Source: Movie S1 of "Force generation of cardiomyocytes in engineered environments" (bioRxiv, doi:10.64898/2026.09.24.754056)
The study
The authors culture human iPSC-derived cardiomyocytes on polyacrylamide gels of two stiffnesses (10 and 30 kPa), either unpatterned or with rectangular adhesive patterns, and measure traction forces and sarcomere motion in the same living cells.

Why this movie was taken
It is an example of the unpatterned, 10 kPa condition: one spontaneously beating cell, free to choose its shape, on a Synthemax-coated gel. Left: fluorescent beads (0.1 µm) embedded in the gel, which move when the gel deforms; the white outline marks the cell boundary. Centre: traction map calculated from bead displacement relative to the first frame; colour gives traction magnitude (no colour bar is visible; blue is presumably low). Right: α-actinin tagged with citrine (ACTN2-citrine line), which labels sarcomere Z-discs. Beads and α-actinin were recorded one after the other, so beats in the side panels need not coincide. Scale bars 10 µm. Acquisition was at 30–40 Hz; the printed clock runs 00:00 to 00:40, probably min:s, but its unit is not stated and it may not be real time.

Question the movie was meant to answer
Where and when does an unconfined cell pull on its substrate, and how do its Z-discs move?

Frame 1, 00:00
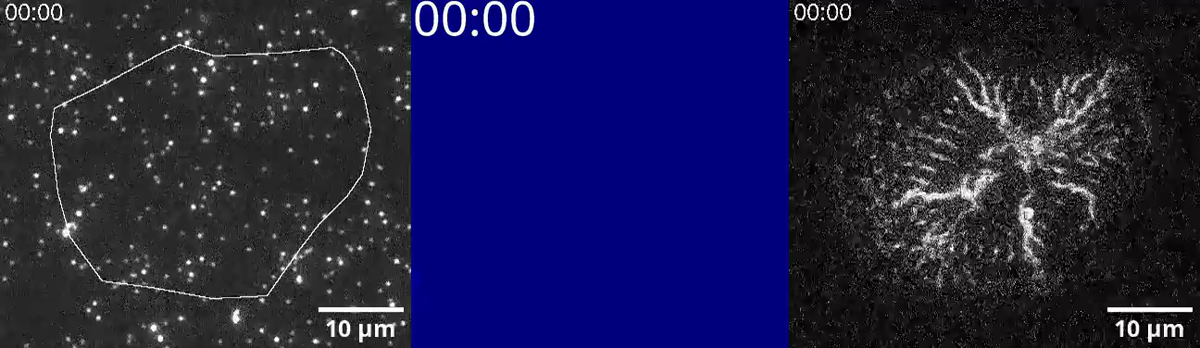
This is a single human iPSC-derived cardiomyocyte, spread to a rounded polygon roughly 30–40 µm across because no adhesive pattern imposes a long axis. In cardiomyocytes generally, an action potential admits calcium, which triggers further release from the sarcoplasmic reticulum. Calcium binding to troponin then lets myosin pull actin filaments toward the middle of each sarcomere, drawing neighbouring Z-discs together. α-Actinin crosslinks actin at those Z-discs, and integrin adhesions pass the force to the gel. Calcium removal ends the beat, and the stretched gel and elastic titin help restore length. The beads will report where the cell pulls, and ACTN2-citrine how its sarcomeres move.

α-Actinin already forms short striations spaced about 1.5–2 µm apart, especially on the left flank, so sarcomeres are assembled. Many striations point toward the cell centre. Since Z-discs lie across their myofibrils, these myofibrils probably run around the cell rather than along spokes. The long, branching arms converging near the centre could be Z-discs joined side by side across neighbouring myofibrils, or α-actinin-rich bundles or immature assemblies; their motion may help distinguish these.

One frame cannot show whether the cell is between beats or finishing one. The blank traction map is zero by definition, because this frame is the reference, so any tension already present is invisible.

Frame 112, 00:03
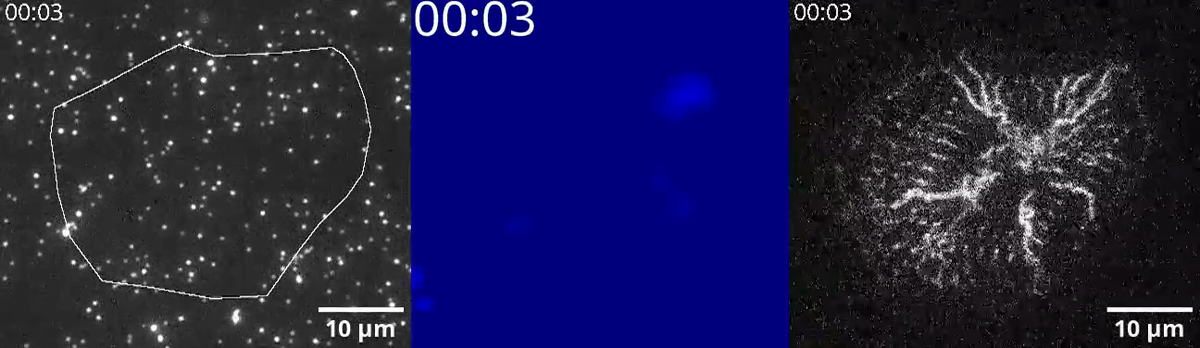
The cell twitches in the ACTN2-citrine recording while its bead recording stays quiet, which is possible because the two were taken one after the other. Z-discs all round the cell move toward its centre from about 00:01, then return before 00:02. The upper-right arm travels most, nearly 0.9 µm. The inward move takes about 0.6 s and the return about 0.3 s, if the clock is in seconds, as expected when crossbridges shorten the sarcomeres and the gel and titin pull them back. At the peak, radial striations crowd together around the circumference, supporting myofibrils that run around the cell.

The bead recording shows mostly rest. One faint traction patch just inside the upper-right corner appears early and persists. The beads there settle slightly outward, by about 0.06 µm, from where they began, so the patch probably reflects a first frame in which the cell was still partly contracted, not added resting tension. It vanishes briefly and then strengthens at 00:03, when weaker spots also appear in the interior. The corner beads now move inward, so a beat is starting. A similarly faint signal outside the cell near its lower-left side, where the cell cannot pull directly, marks the noise floor.

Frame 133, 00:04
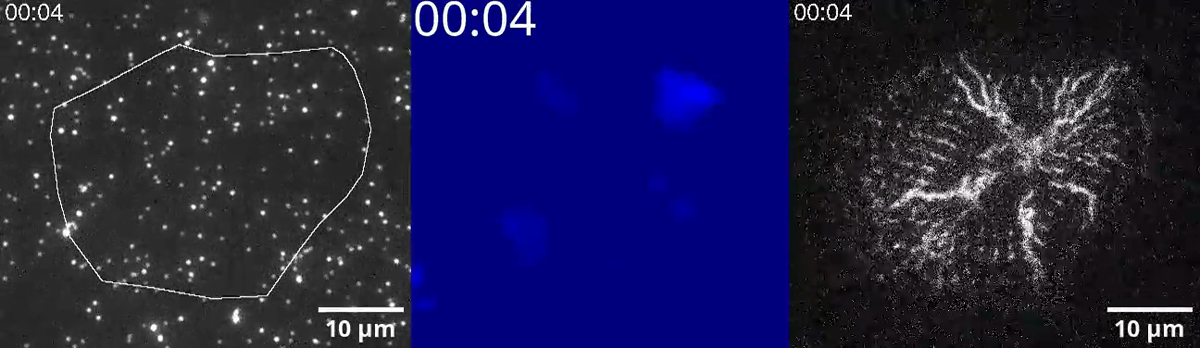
The cell makes its first clear beat in the bead recording, pulling on the gel at about five separate sites. Traction rises at all of them nearly together, strongest inside the upper-right corner and next at the lower left. The beads at these sites move toward the cell centre, by about 0.45 µm at the corner and about half that at most other sites, so the cell pulls its adhesions inward against one another. The shared timing fits one calcium transient activating myofibrils throughout the cell, with a few adhesion clusters carrying most of the load. The weak interior spots at 00:03 were therefore the start of this beat.

Force builds over roughly 0.5 s and then drops steeply within 0.2 s, if the clock is in seconds. Relaxation is unfinished at 00:04: all the main sites keep some traction, and the corner beads are still displaced by over a third of their peak.

The patches lie roughly beneath the outer parts of the α-actinin arms if the panels are aligned, suggesting these may be force-bearing. The arms are at rest here, but they were recorded separately, so this does not mean that Z-discs stay still during a beat.

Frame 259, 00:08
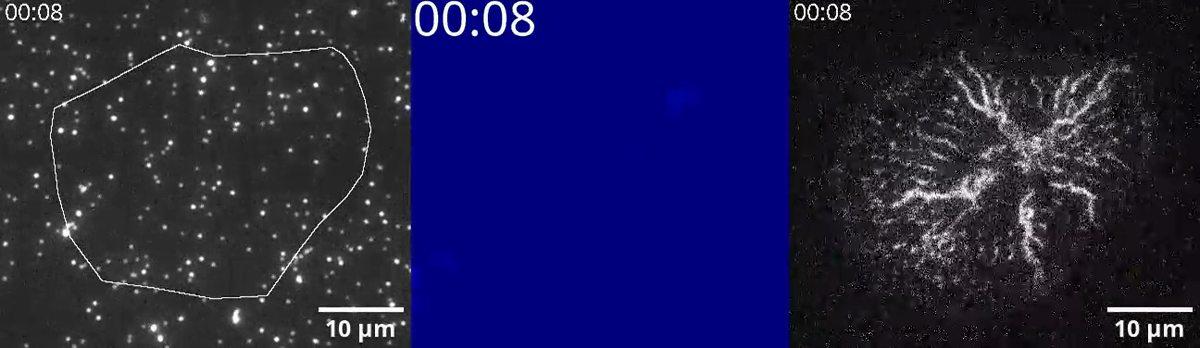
The cell finishes relaxing within about 0.2 s after 00:04, if the clock is in seconds, and then rests in the bead recording. All five sites clear together, as expected once calcium is pumped away, crossbridges detach and the stretched gel recoils.

The separate ACTN2-citrine recording holds a clear twitch instead. From about 00:05 to 00:06, Z-discs around the whole cell move inward by roughly 0.4–0.9 µm, reach their innermost position at 00:06 and return within about half a second. The inward stroke is again slower than the return, as expected if myosin draws the Z-discs together and elastic recoil helps separate them.

The upper-right corner blanks as relaxation passes, then regains its faint traction. Its beads meanwhile settle slightly outward of their first-frame position and stay there, so this signal is a reference effect rather than rebuilt tension. It weakens and blanks just before 00:08, as the corner beads begin moving inward again through that reference position: a second beat is about to start. Signals outside the cell still flicker at the noise floor.

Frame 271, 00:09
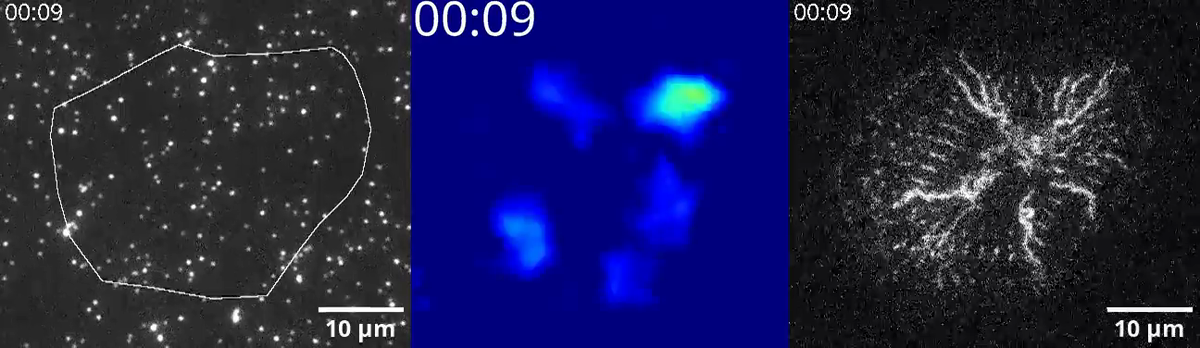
The cell starts a second clear beat, pulling on the gel at the same five sites as before, again hardest inside the upper-right corner and next at the lower left. This repeat suggests that stable adhesions and the myofibrils attached to them set the force pattern, rather than new contacts forming with each beat. The corner becomes visible first, but as the strongest site it would cross the detection threshold first even if all sites were activated together, so this is not evidence of a spreading wave.

Traction rises over about 0.4 s, if the clock is in seconds, and its growth slows toward the end. This probably reflects crossbridges, recruited by calcium, stretching the gel until its resistance nearly balances their pull. Whether this is the peak is not yet clear. The two observed beats start roughly five clock units apart, a slow rhythm unless a brief twitch was missed.

The Z-disc arms still show no clear shift in their separate recording.

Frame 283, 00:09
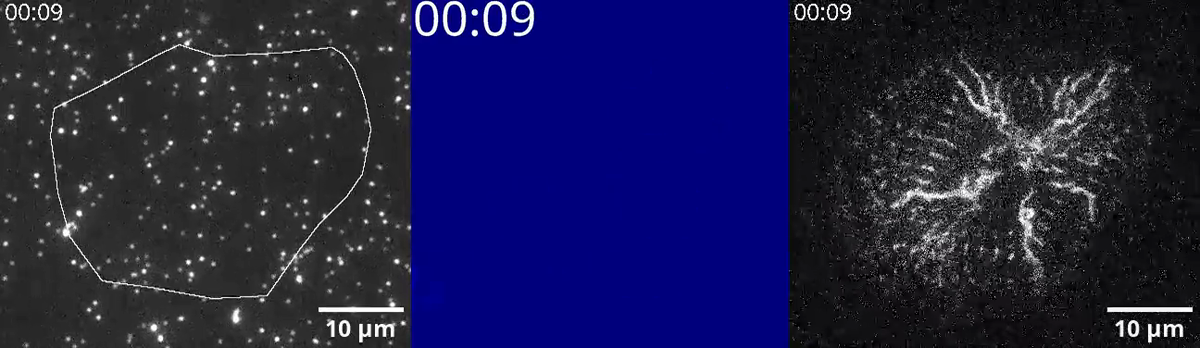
The cell completes its second beat and has nearly relaxed by the end. Traction peaks almost immediately after the previous frame, confirming that it was near maximum, then falls at all five sites together: slowly at first, then steeply. Relaxation takes about 0.3 s from the peak if the clock is in seconds. The lack of a long plateau fits a single twitch: calcium is probably pumped back into the sarcoplasmic reticulum and expelled from the cell, crossbridges detach, and the stretched gel recoils. The upper-right corner and lower left remain visible longest, as expected of the strongest sites even if all relax in step.

The map goes blank although the corner beads are still about 0.1 µm inward of their resting place, roughly a fifth of their peak displacement. Zero traction therefore does not mark full rest. The cell is probably passing back through the partly contracted state in which the reference frame was taken.

The separately recorded Z-disc arms hold their positions through this interval.

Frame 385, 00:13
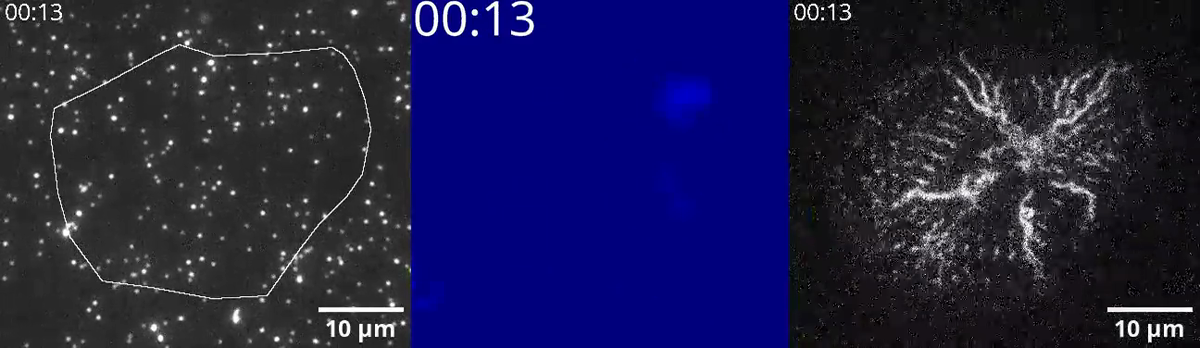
The cell finishes its second relaxation, rests for about three clock units and begins a third beat in the bead recording. At 00:13 traction inside the upper-right corner strengthens and becomes more compact, weak spots reappear in the interior, and the corner beads move inward. Beats start about four to five clock units apart, fitting slow spontaneous pacemaking.

Meanwhile the ACTN2-citrine recording captures another full twitch. Z-discs on every flank move toward the cell centre from late 00:09, reach about 0.4–0.9 µm at 00:10, and return by about half a clock unit later. The left-flank striations crowd together along the circumference and then spread again, which is sarcomere shortening and relengthening in myofibrils that run around the cell. The long arms move inward with them, farther at their outer tips than near the centre.

Between beats the corner's faint traction returns by 00:10 and persists while its beads rest slightly outward of their first-frame position. It blanks again just before the third beat. That sequence does not fit an adhesion regaining resting tension; it fits a reference frame taken before relaxation was complete. Signals outside the cell still flicker at a similar level.

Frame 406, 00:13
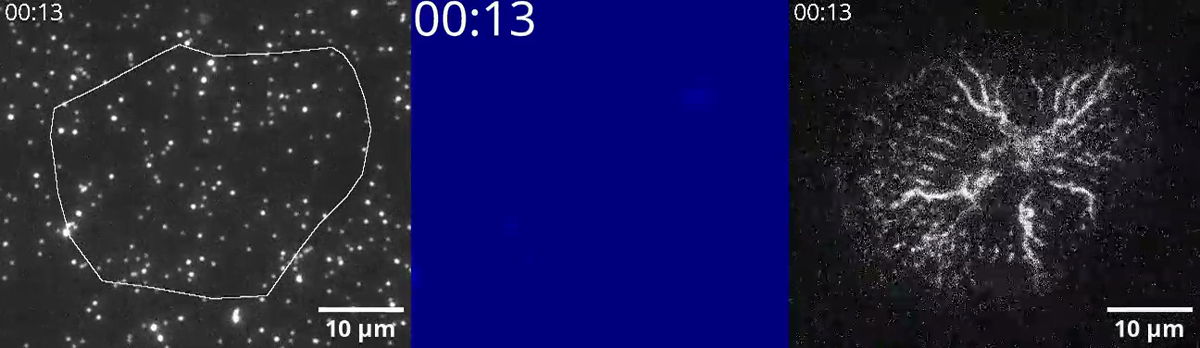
The cell completes a third beat, confirming the onset suspected in the last note. It again pulls inward at the same five sites, hardest inside the upper-right corner and next at the lower left, so the adhesions and myofibrils bearing the load have stayed stable across three twitches. All sites strengthen and weaken nearly together, fitting one cell-wide calcium transient.

Traction builds over roughly 0.3 s, stays near maximum for about 0.1 s, then falls almost to the reference level in about 0.3 s, if the clock is in seconds. The steepest fall follows that brief peak, probably as falling calcium lets crossbridges detach and the gel recoils.

The corner nearly clears again, as after the second beat, while its beads still have about a quarter of their displacement to recover. The blank map therefore marks passage through the partly contracted reference state rather than tension lost below its resting level.

The separately recorded ACTN2-citrine arms stay at rest here.

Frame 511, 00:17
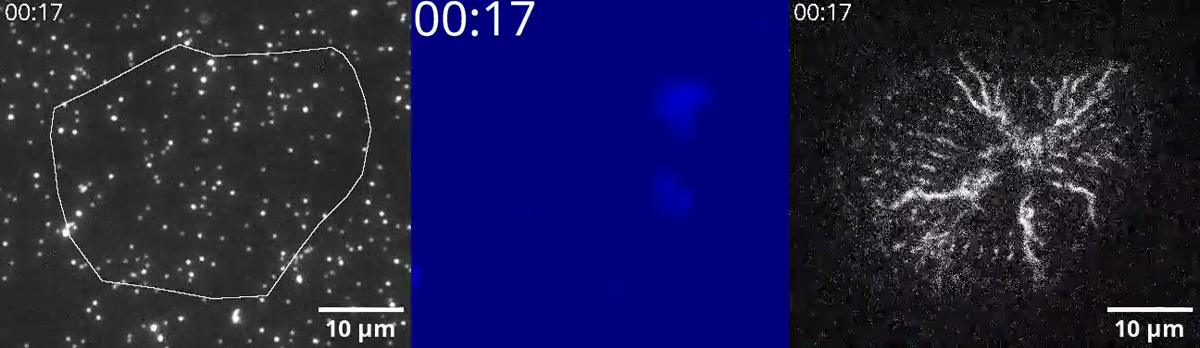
The cell rests after its third beat in the bead recording, then starts a fourth: by 00:17 traction has strengthened inside the upper-right corner and risen at a second site below it, with only hints elsewhere. The weaker sites may simply not have crossed the detection threshold yet. Onsets remain about four to five clock units apart, a fairly steady spontaneous rhythm.

The separate ACTN2-citrine recording shows a strong twitch during this rest. Z-discs move inward from 00:14, reach about 0.4–0.9 µm at 00:15 and are nearly back within another third of a clock unit. All flanks take part, so sarcomeres throughout the cell shorten in one coordinated contraction.

The corner's faint traction is back by 00:14, fluctuates around one level, then blanks just before the new beat. The beads explain this: at rest they lie slightly outward of their first-frame position, and the map reads zero when they pass it. The reference frame probably caught the tail of an earlier beat. Because the map shows magnitude only, relaxing beyond that state appears as traction. Signals outside the cell reappear too, so very faint patches still need caution.

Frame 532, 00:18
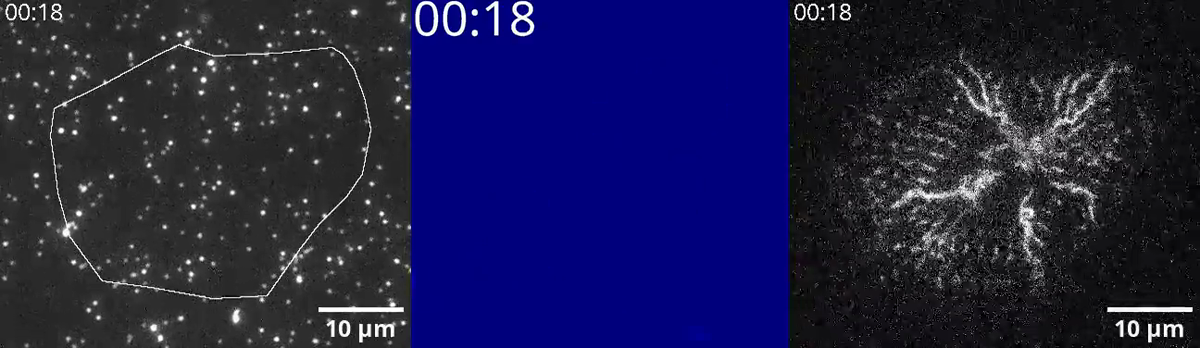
The cell completes its fourth beat, confirming the onset suspected in the last note. It loads the same five sites, again hardest inside the upper-right corner, so its adhesions and myofibrils keep a stable force pattern. Traction builds over about 0.3 s, stays near maximum for about 0.1 s and falls to the reference level in roughly 0.25 s, if the clock is in seconds. This closely matches the third twitch, as expected of a repeatable calcium transient.

The sites may not be perfectly synchronous. The lower left peaks at least as high as the site below the upper-right corner, yet becomes visible later and fades later. A detection threshold alone does not easily explain that order. Activation may arrive slightly later there, or relaxation may be slower, though a baseline bias could contribute.

The corner goes blank again, compatible with passing through a reference state that was not fully relaxed, but not proof. The separately recorded ACTN2-citrine arms show no clear shift.

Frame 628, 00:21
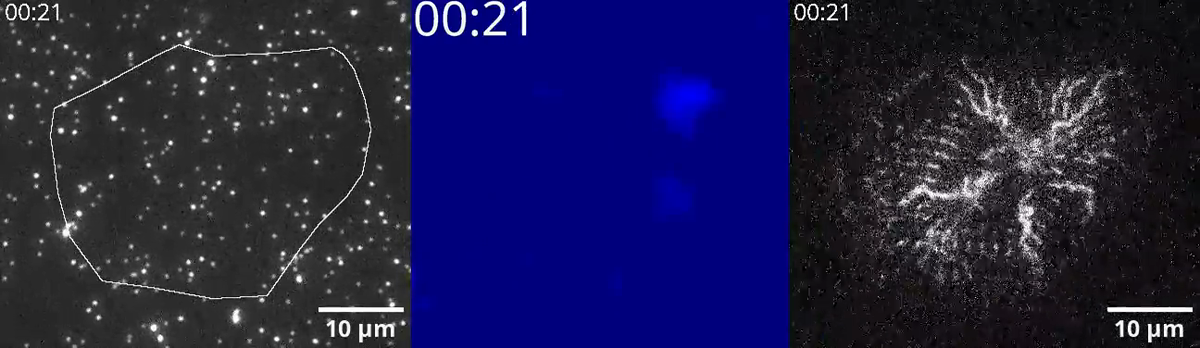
The cell rests after its fourth beat in the bead recording, then begins a fifth. By 00:21 traction has risen sharply inside the upper-right corner and at the site below it, while the lower left shows no clear signal yet. This repeats the order seen as the fourth beat began, modestly supporting slightly earlier activation on that flank. The last three onsets are about four clock units apart, so the spontaneous pacemaking looks steady.

After the fourth beat the corner goes blank, then its faint traction returns within about half a clock unit and holds level. That quick settling fits relaxation passing through a partly contracted reference state better than slow regain of tension.

At 00:21 the separate ACTN2-citrine recording is also in a twitch, and near its peak. Z-discs have moved inward by about 0.4–0.9 µm on every flank, so the arm tips do sit closer to the centre and the striations are crowded. This twitch comes over six clock units after the previous one, a longer pause than earlier in that recording. Its overlap with the fifth traction beat is coincidental, since the two were not recorded together.

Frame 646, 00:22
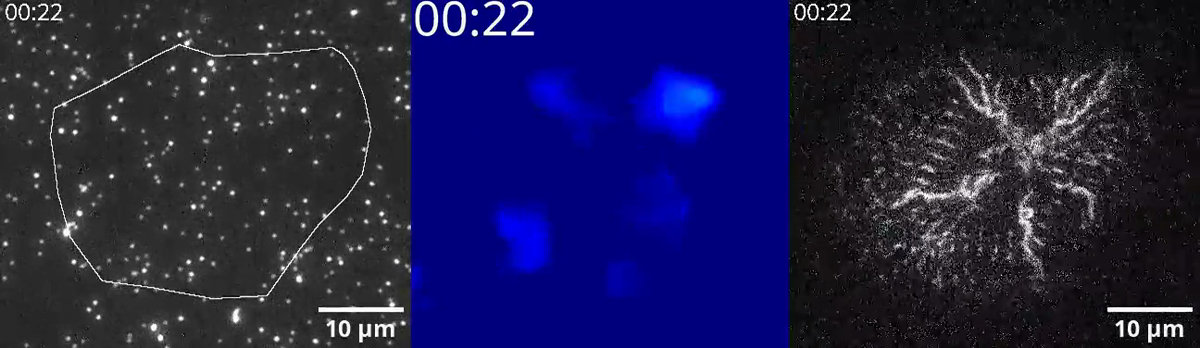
The cell completes its fifth beat's peak and is partway through relaxing, again loading the same five sites and hardest inside the upper-right corner. Traction climbs for about 0.3–0.4 s, stays near maximum for about 0.1 s, then drops steeply, if the clock is in seconds, as falling calcium probably lets crossbridges detach.

The slight asynchrony returns. The site below the corner rises before the lower left but is nearly gone by 00:22, while the lower left and upper left still pull. A fixed detection threshold or a constant offset would not readily make one site both start and finish earlier. A small delay in activation or force transmission across the cell, or different local twitch kinetics, therefore becomes more likely.

In the separate ACTN2-citrine recording, the cell relaxes from the twitch that peaked at 00:21. Z-discs return outward to their resting positions in about 0.35 s, roughly half the time they took to move in, as crossbridges detach and titin and the stretched gel restore sarcomere length.

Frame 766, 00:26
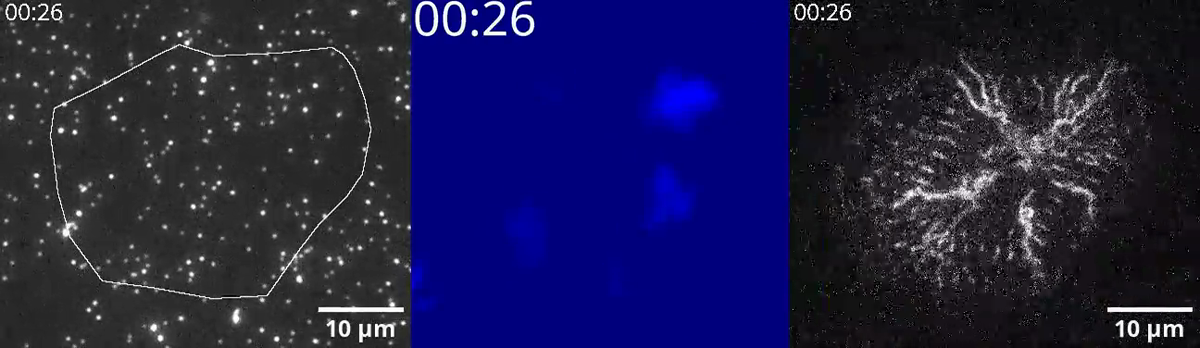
The cell finishes its fifth beat, rests for about three and a half clock units in the bead recording, then starts a sixth at 00:26, again about four to five units after the last onset. The recovery is quick: all sites but the upper-right corner are back at the reference level well before 00:23, as expected if calcium is removed and crossbridges detach, and they stay quiet until the next beat.

The new rise repeats the regional order. The site below the corner is already stronger than the lower left, whereas the lower left was the stronger of the two during the previous relaxation. This recurring reversal makes a real timing difference more likely than a tracking artefact, though it cannot separate delayed activation from slower local twitch kinetics.

In the separate ACTN2-citrine recording, the cell makes a full twitch during this rest. Z-discs on all flanks move toward the centre from 00:25, reach about 0.4–0.9 µm late in that clock unit, and are almost back by 00:26. The lower arm's slightly short look at 00:26 is the tail of this relaxation. It follows the previous twitch by about four clock units, so the Z-disc rhythm resembles the traction rhythm.

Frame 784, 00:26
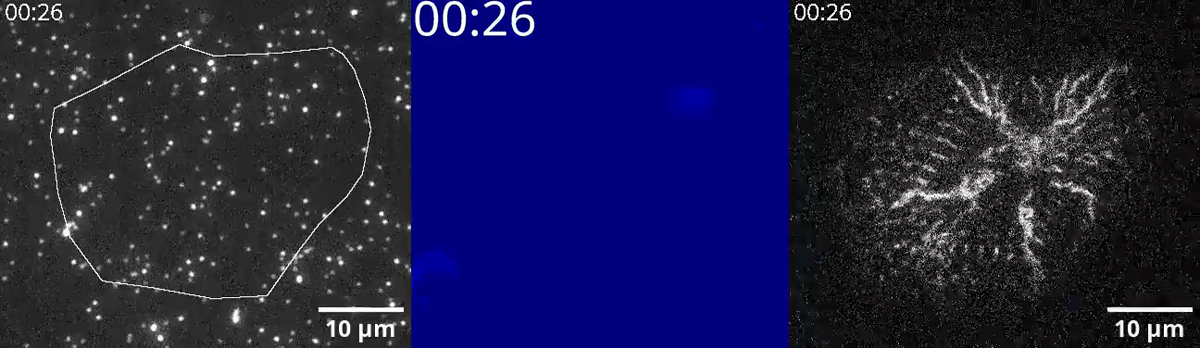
The cell completes its sixth beat, loading the same five sites, again hardest inside the upper-right corner and next at the lower left. Traction climbs for about 0.3 s, holds near maximum for 0.1 s, then collapses within about 0.2–0.3 s, if the clock is in seconds. Crossbridge detachment and recoil of the stretched gel probably act together as calcium falls. The corner map is faint at the end, but its beads still lie roughly 0.15–0.2 µm inward, so gel recovery is unfinished.

The regional order recurs. When the corner is at a similar moderate level on either side of the peak, the site below it is stronger during the rise, while the upper left is stronger during the fall. The upper left therefore seems to lag too, so the delay may not be special to the lower left; later activation and slower local relaxation remain indistinguishable.

In the separate recording, the ACTN2-citrine arms and striations are back at rest and do not move further, having just completed their own twitch.

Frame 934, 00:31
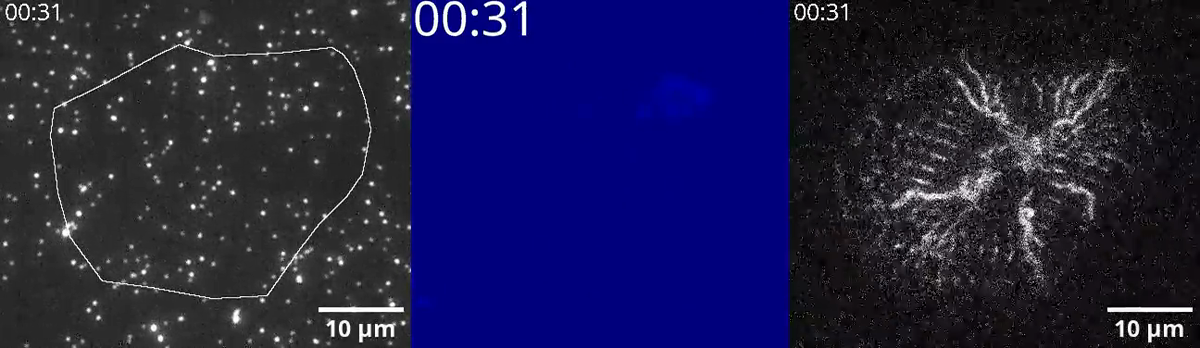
The cell rests after its sixth beat in the bead recording, with no traction twitch in this interval. The corner beads complete their return within about 0.2 s after 00:26, if the clock is in seconds. The map there blanks briefly, regains its faint signal and then holds level, again as expected when the gel relaxes slightly beyond a partly contracted reference state. The lower-left signal lies outside the cell outline and flickers away by 00:31, so it says nothing about that adhesion site. The corner patch and a very faint interior spot at 00:31 come with no inward bead movement, so no beat has started. This pause is already longer than the earlier ones.

The separate ACTN2-citrine recording does contain a twitch. From late 00:29, Z-discs around the cell have moved inward by roughly 0.4–0.9 µm, and they return within about a third of a clock unit; the whole movement lasts about one unit. It comes about four units after the previous Z-disc twitch, so the long pause in the bead recording is not seen at this point in the other one. Small beat-to-beat variation is common in spontaneously beating iPSC-derived cardiomyocytes.

